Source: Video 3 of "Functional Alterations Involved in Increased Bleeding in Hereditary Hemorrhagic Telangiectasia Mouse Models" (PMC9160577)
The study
The authors study how bleeding is controlled in mouse models of hereditary hemorrhagic telangiectasia, a genetic bleeding disorder. The models are mice with one working copy of endoglin (Eng+/-, HHT-1) or of Alk1 (Alk1+/-, HHT-2), each compared with wild-type littermates.

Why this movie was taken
It belongs to the flow-chamber adhesion assays. Mouse lung endothelial cells form a monolayer coating a microfluidic channel. Washed platelets from healthy human donors, stained with calcein (green), are perfused in, left to adhere without flow for 10 min with the integrin activator CXCL12, then subjected to flow at 2 dynes/cm2 for 2 min. The endothelial cells are not described as labelled. Single panel, fluorescence microscope. The text cites Videos 3 and 4 for the Alk1 comparison; from the order this one is probably the Alk1+/+ control, but neither caption nor label confirms the genotype. The printed clock, read as h:mm:ss, runs from 0:25:08 to 0:27:09. No scale bar.

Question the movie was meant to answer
What happens to platelets resting on this endothelial monolayer when flow is applied?

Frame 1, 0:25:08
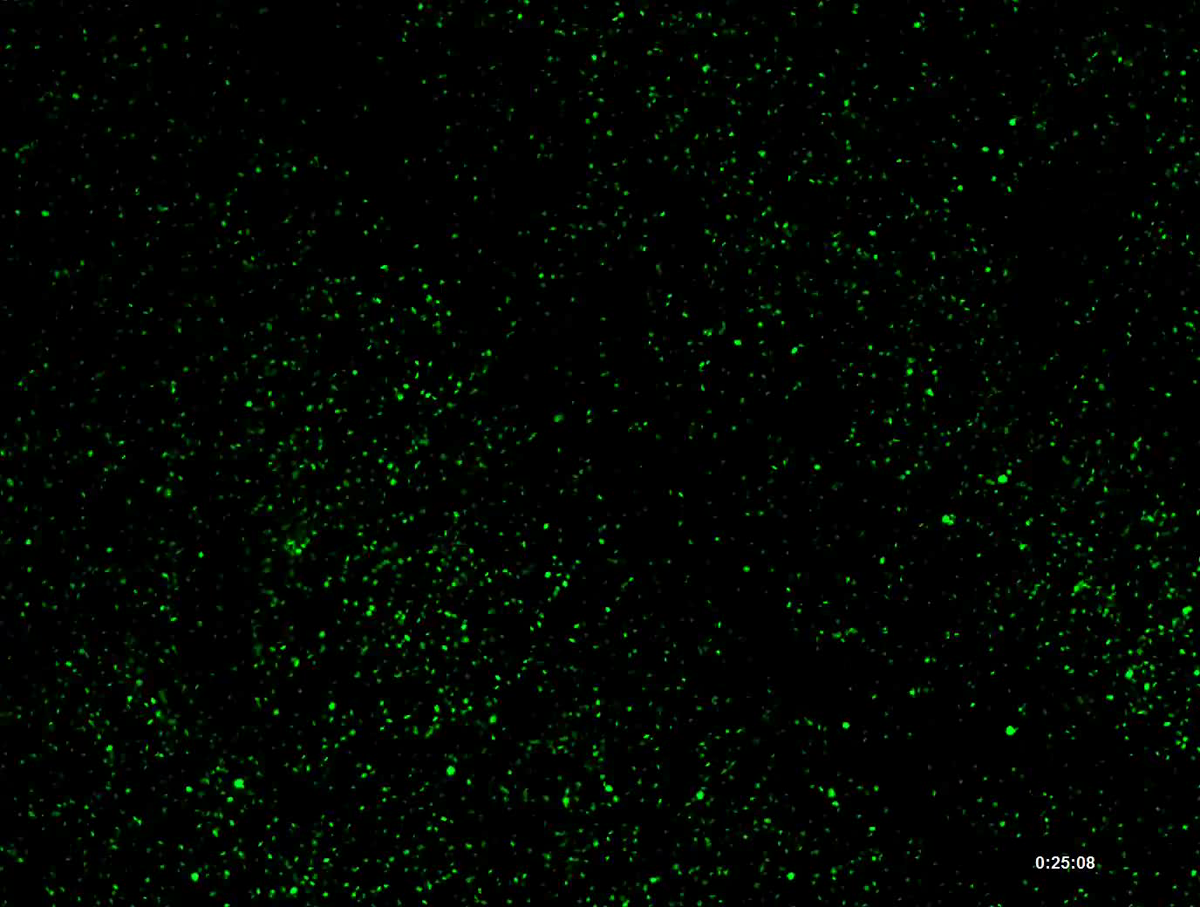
Single platelets lie scattered over an endothelial sheet that we can't see, and the question is which of them are bound and which have merely settled. Calcein is retained inside intact cells, so each point marks a platelet with a sound membrane; it does not report activation or attachment. From other work, healthy endothelium keeps platelets away with its glycocalyx, nitric oxide, prostacyclin and ADP-degrading CD39. CXCL12, acting through CXCR4, can shift integrins such as platelet αIIbβ3 to a high-affinity state, letting them grip endothelial ligands directly or through bridging proteins such as fibrinogen. In human endothelium one such ligand is endoglin itself, which helps platelets resist detachment by flow (PMC5843676); whether mouse endoglin does the same is not shown here. Flow at 2 dynes/cm², a low, vein-like shear, will drag on every platelet and should carry off those without enough bonds. Because the platelets come from healthy donors, a genotype difference would point to the endothelium, where Alk1 works as a BMP9/10 receptor with endoglin as co-receptor.

At this point roughly 2,500 platelets are present, mostly as separate compact points rather than streaks, so they are probably still at rest. A few larger, brighter spots are probably small aggregates. The coverage is patchy, with dense areas beside nearly bare ones, which could reflect uneven settling or local differences in the monolayer. One still frame cannot separate adhesion from sedimentation.

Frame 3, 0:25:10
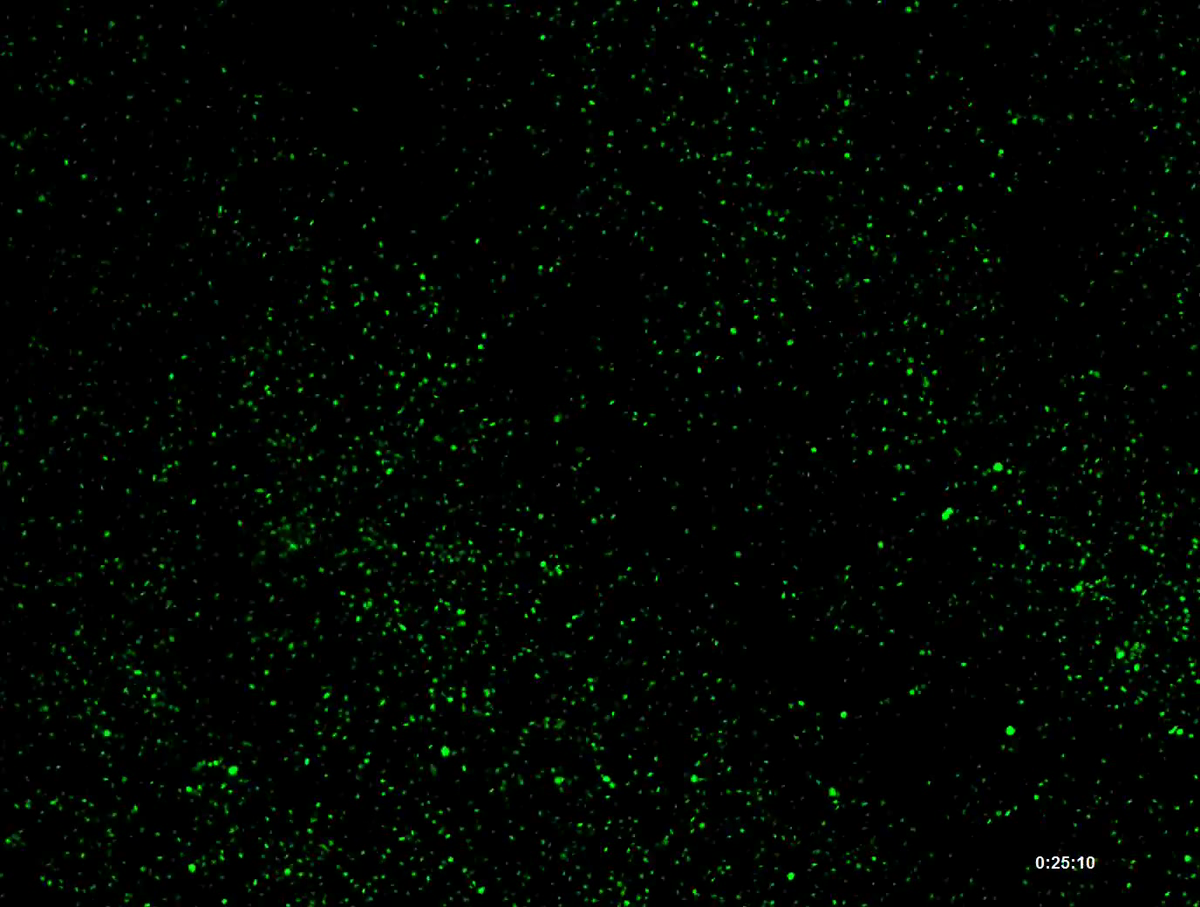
Most of the platelets turn out to be loose: a brief fluid movement rocks them over the endothelium, while a minority hold their ground. Within about a second many stretch into short streaks parallel to one another, then return to compact points a few platelet widths or less from where they began. Several larger clumps first slide one way, then partly come back while drifting sideways. This looks like a small jolt or slosh in the channel, probably from starting the pump or opening a valve, rather than steady washout.

Some single platelets and at least one bright aggregate stay exactly in place while their neighbours move, so the stage did not shift. These are the best candidates for platelets held by bonds, plausibly through activated integrins. The movers are settled or at most weakly tethered, since ten minutes with CXCL12 has not fixed them firmly. Numbers and patchiness are broadly preserved, so little clearing has occurred yet.

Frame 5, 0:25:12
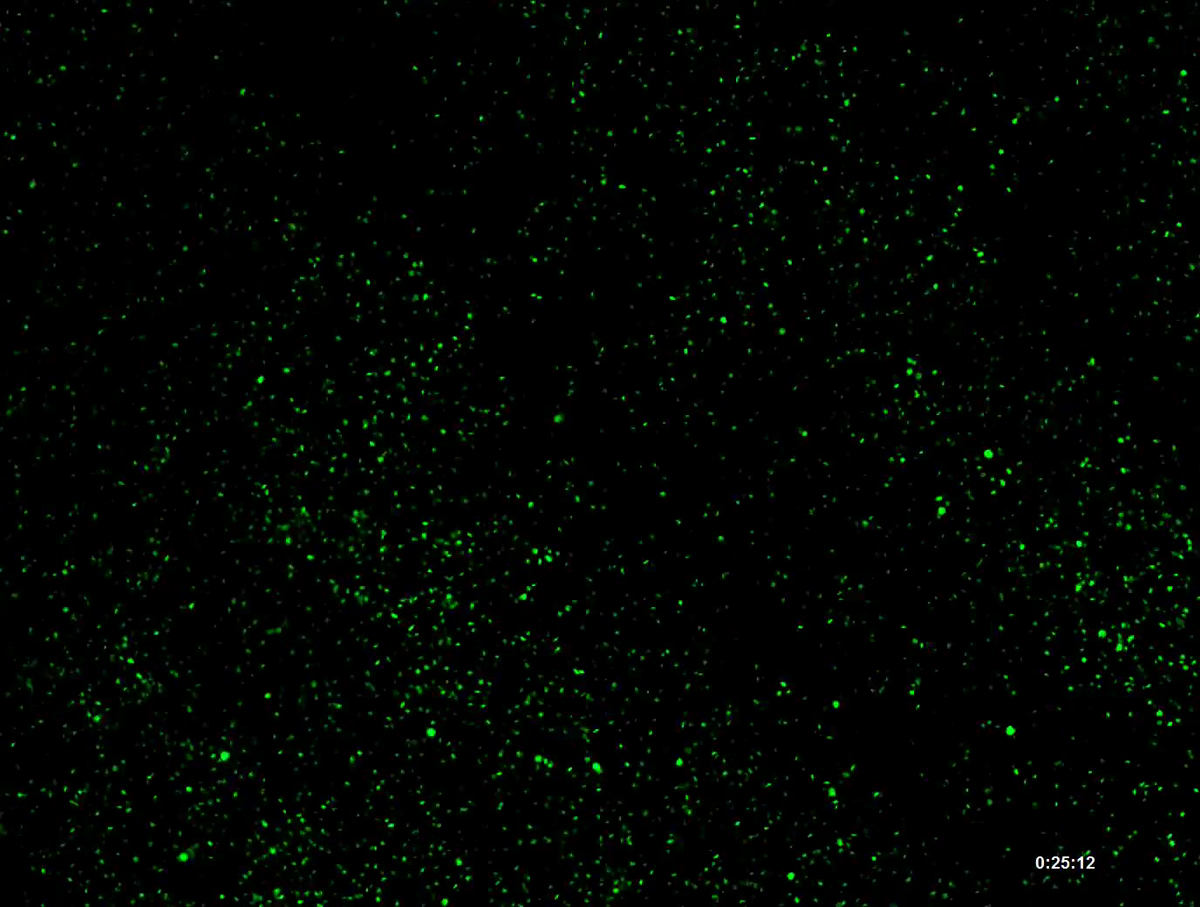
The loose platelets are jolted again but not washed away, while the bound minority passes a second small mechanical test. Within a second most platelets smear into short parallel streaks, then sharpen into compact points displaced a little to one side of the streak direction. Several large clumps make nearly the same small shift together, as cells carried passively by fluid would. Their net movement is a few platelet widths, so flow is probably still unsteady rather than a sustained 2 dynes/cm².

A bright aggregate and several smaller spots keep their exact positions through both disturbances, which strengthens the case that they are held by bonds, though the bonds' identity is not shown. One bright doublet appears to separate: one part stays near its place while the other shifts with the loose population, suggesting that touching platelets need not be firmly joined. Overall numbers and patchiness remain similar, so the weakly attached platelets have yet to meet a force that clears them.

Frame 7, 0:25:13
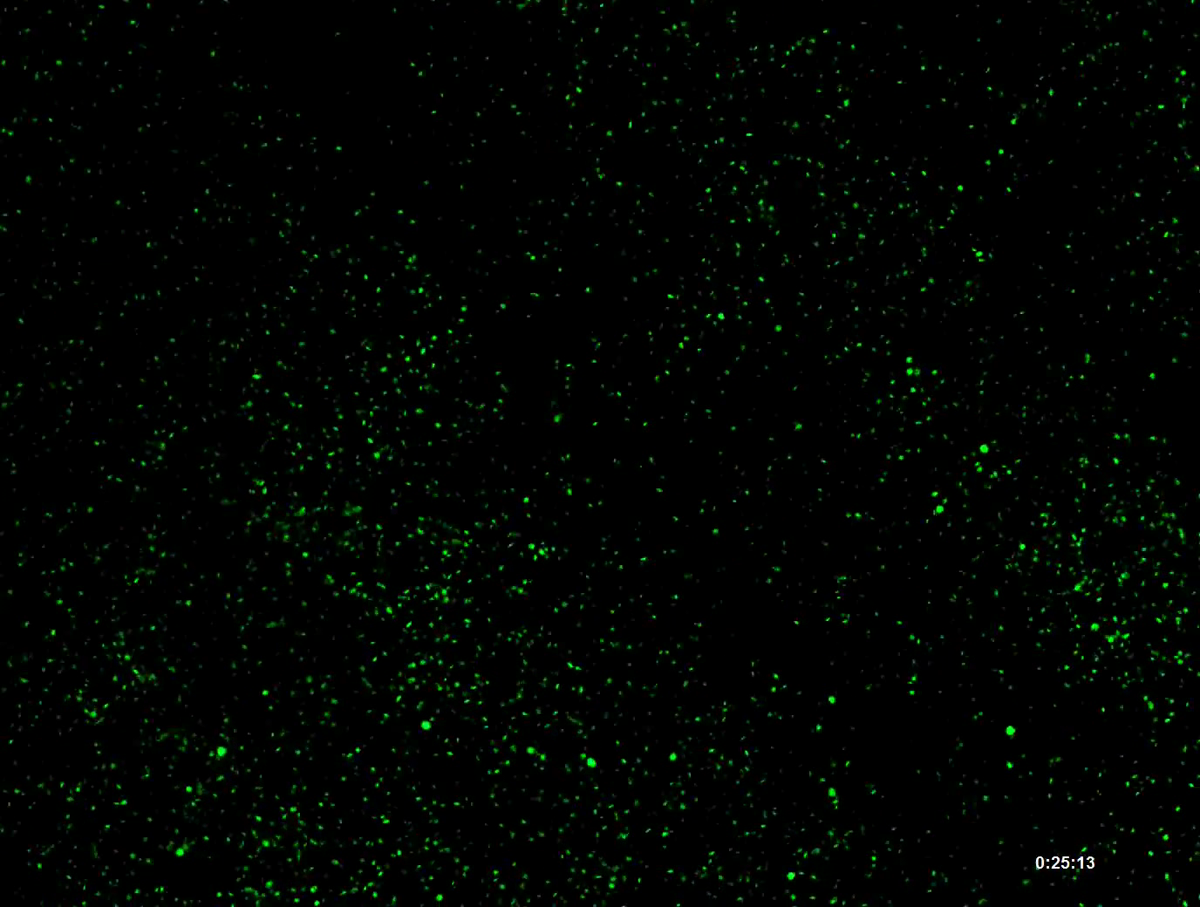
The loose platelets creep across the endothelium together, still far short of washout, while the bound minority stays put. Most are compact points, and single platelets and several large clumps have shifted the same way by about a platelet width. The shift varies from clump to clump, and the members of one touching pair move unequally, as expected of separate bodies sliding or rolling rather than a displaced stage. At least two bright spots have not moved, including the aggregate that held before.

The slow pace is informative. At 2 dynes/cm² in watery buffer, an unbound platelet skimming the surface should travel on the order of a hundred micrometres per second, yet this drift is probably only a few. Either flow is barely established or weak, short-lived contacts are braking many cells; because large clumps creep at a similar pace, weak flow is likelier. Overall numbers and patchiness hold, so detachment still cannot be judged.

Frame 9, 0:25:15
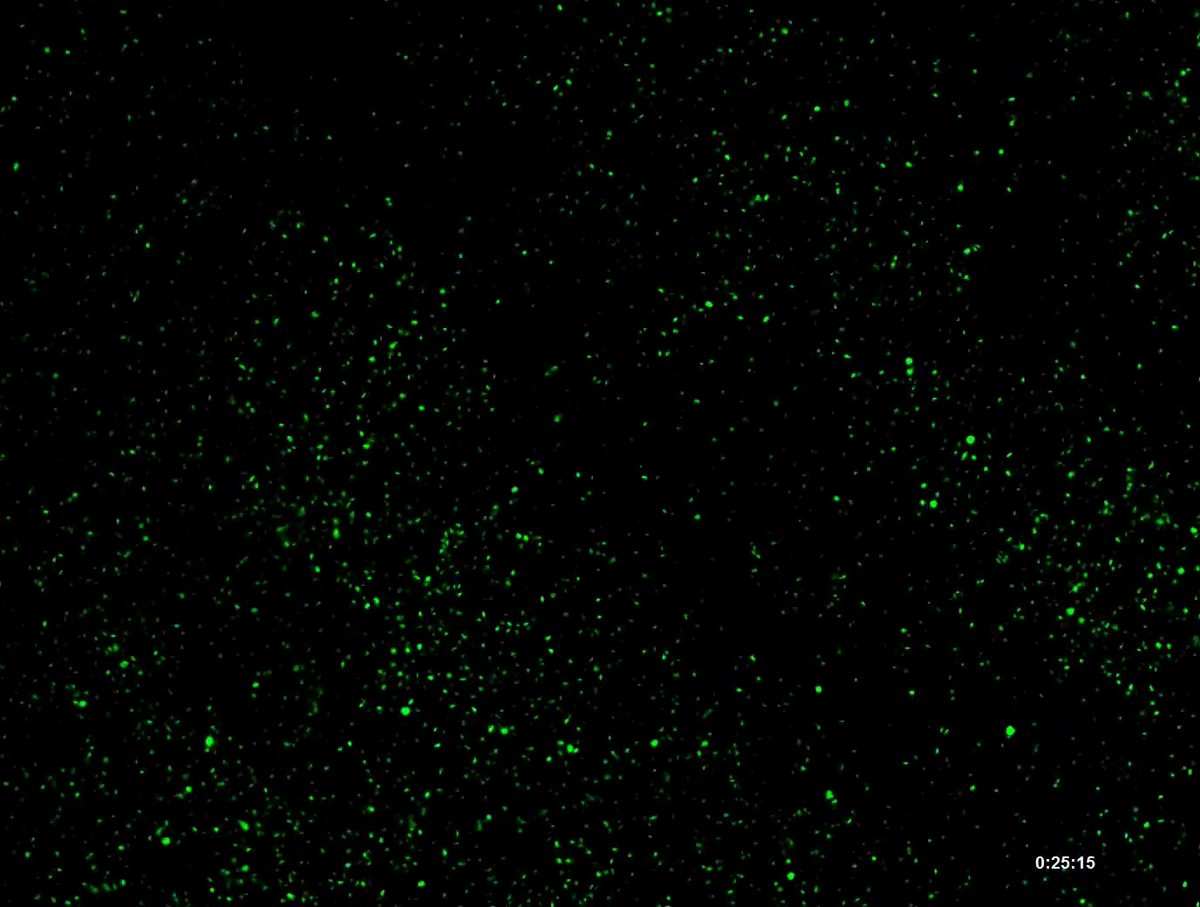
The loose platelets keep sliding over the endothelium in one direction, first quickening to nearly twice their earlier pace and then slowing again, so this looks more like fluid wandering after the jolts than flow steadily building up. Most of the traceable large clumps move one to three platelet widths, probably less than ten micrometres per second, with the greater part in the first half of the interval. Because clumps far apart quicken and slow together, changing flow explains this better than new bonds forming on each cell. Their distances still differ about twofold, probably from differences in height above the uneven cell surface or in transient contacts.

The bound minority again does not move: the aggregate that held before and at least three other bright spots keep their places among the drifting cells. In one touching pair, a platelet appears to slide past a partner that stays put, again suggesting that contact alone does not tether it. Overall numbers and patchiness are little changed, so clearance has not begun.

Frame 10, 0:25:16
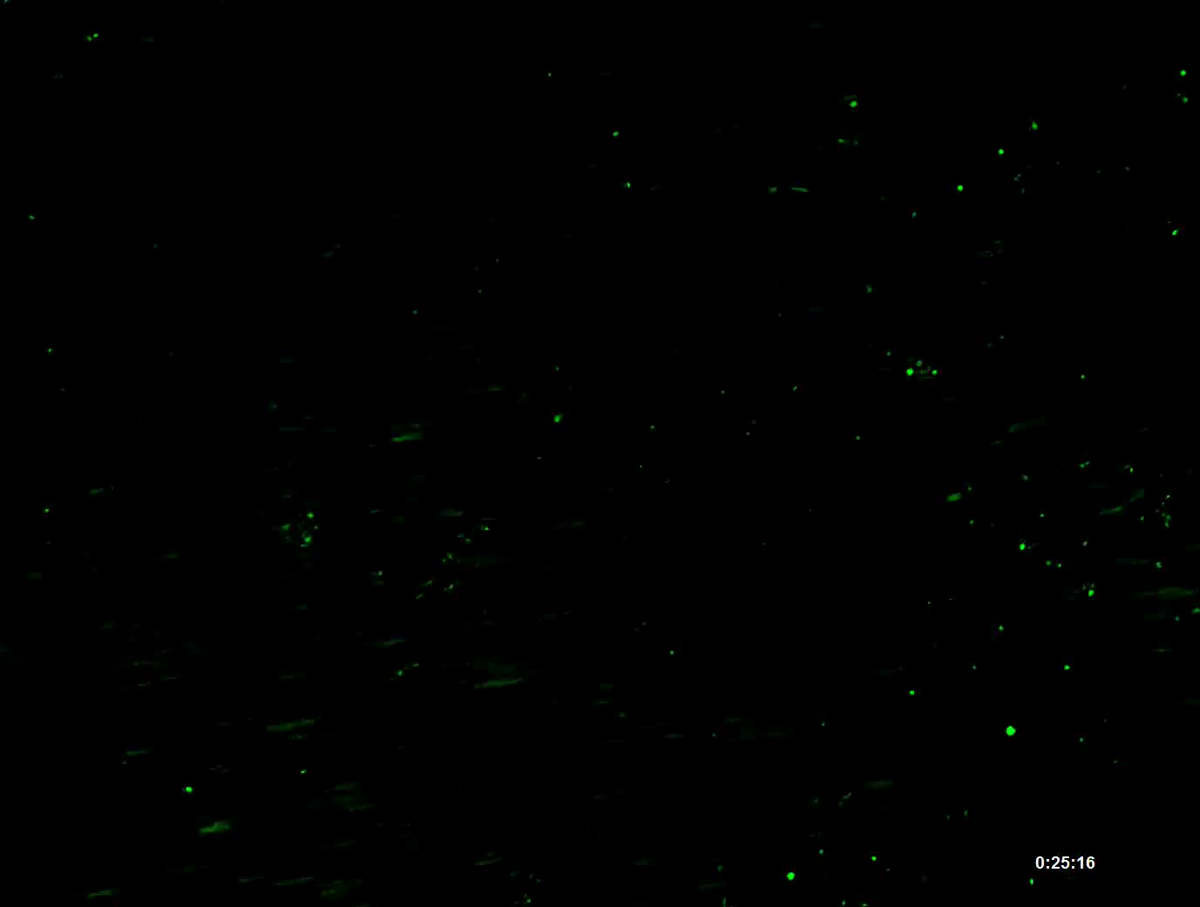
Sustained flow has arrived, sweeping most platelets along the endothelium and leaving a bound minority. The crowded field of over two thousand points has given way to parallel streaks and a little over a hundred compact spots. Platelets that stay put are as bright as before, so this is clearance rather than a dimmer image. The larger streaks span several platelet widths, so these clumps move much faster than the earlier creep. Several platelets that remain have stepped a width or two along the channel, against the direction of the earlier diagonal creep. That creep was therefore back-drift or settling fluid, not the start of this flow. Single platelets in motion may blur below detection, so the missing ones are mobilised but not all yet gone from the channel.

The aggregate that held through the jolts stays put, along with other long-stationary spots, as expected if bonds resist drag. Many large clumps are carried off, so size or mutual contact does not secure them. Compact platelets also remain in local groups, probably where the monolayer is more adhesive or has gaps exposing matrix, though the unlabelled endothelium cannot show which. Most contacts formed with CXCL12 were evidently too few or weak to resist this drag.

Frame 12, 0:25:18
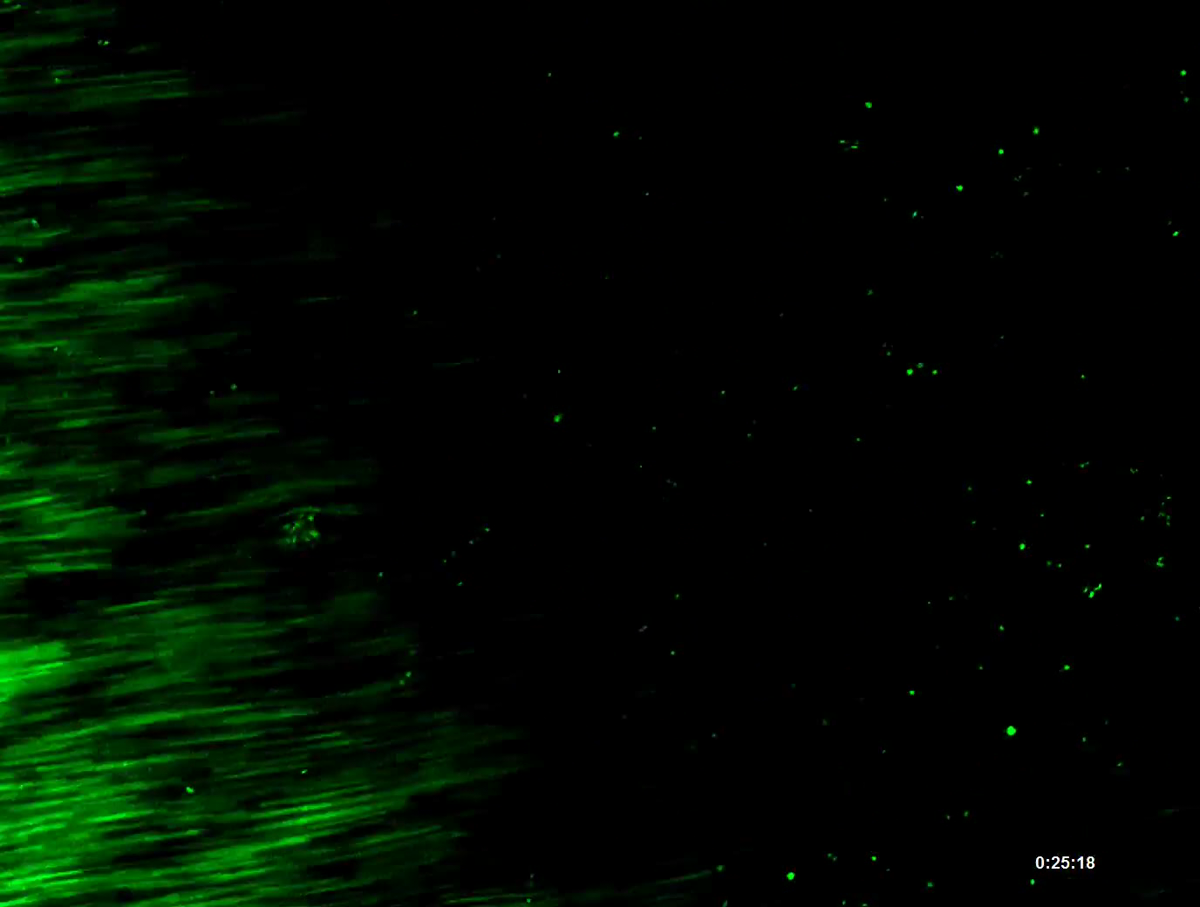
Flow now tests the bound platelets in earnest. The earlier loose population is almost gone, and a dense stream of platelets pours in from one side. First most streaks disappeared, leaving mainly compact platelets, most of them still. Within about a second, the stream then covered about a quarter of the field, as long streaks of fast-moving suspended cells. These are probably loose platelets swept from upstream or the inlet. Bound platelets that slipped as the field cleared moved the same way as the incoming stream, so a flow reversal returning departed cells is unlikely. Spots beyond the front did not brighten, so this is more cells, not a camera change.

The bright long-stationary aggregate and most other compact spots hold, though about a quarter of those remaining slipped by up to a couple of platelet widths in the first second, nearly all away from the incoming side. At least one bright one then stayed put, as if its bonds re-formed or it caught on a stronger site. A patch of about a dozen platelets persists amid the stream, probably marking a locally adhesive endothelial cell or a gap. Attachment beneath the stream can't be counted yet.

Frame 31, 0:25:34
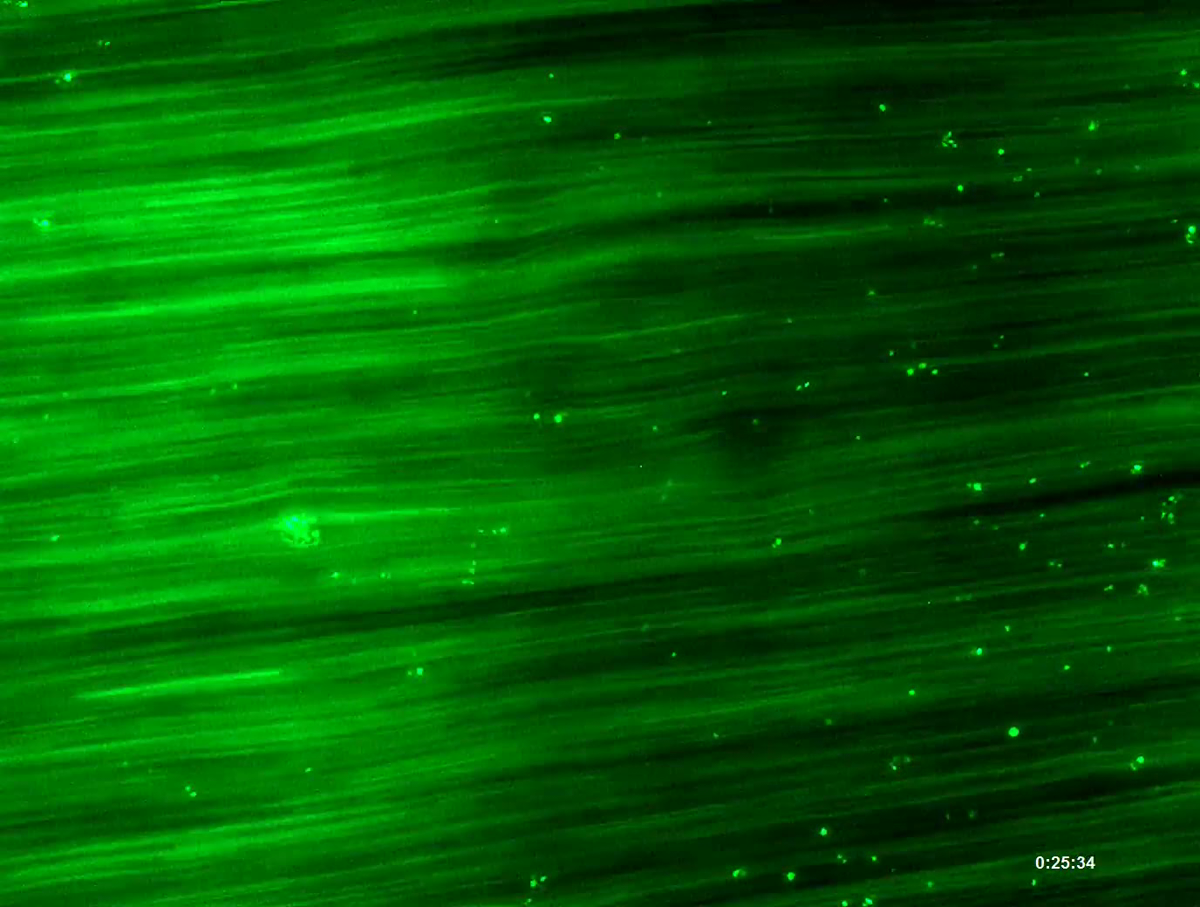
The endothelium is now under a fast, continuous stream of suspended platelets, and the bound population gains members faster than it loses them. The stream crosses the whole field within about five seconds, then its separate streaks lengthen and merge into near-continuous lines as cell flux and speed rise. Its persistence in one direction supports an upstream reservoir rather than a flow reversal.

Most long-stationary platelets hold, and the bright aggregate shifts downstream by less than its own width. At least thirty new compact spots appear downstream of mid-field in places that were dark before, and stay. Most come in the stream's first ten seconds, several beside platelets already attached. Passing cells are therefore arresting, probably through CXCL12-primed integrins binding endothelium or bridging proteins to neighbouring platelets. Other early contacts fail: about a fifth of the platelets bound there at the outset are lost or slide out of reach. One downstream group of about half a dozen holds until about 0:25:25, then travels some dozen platelet widths together. Its members change their arrangement as they go, as if they decorated one loose body that turns as it moves.

Streamlines bend around the dozen-platelet patch, so my suggestion of a gap now looks unlikely: the platelets probably coat a protruding object, perhaps a rounded endothelial cell. Similar deflections around dark, platelet-poor spots suggest other unlabelled obstacles, so protrusion alone does not ensure capture.

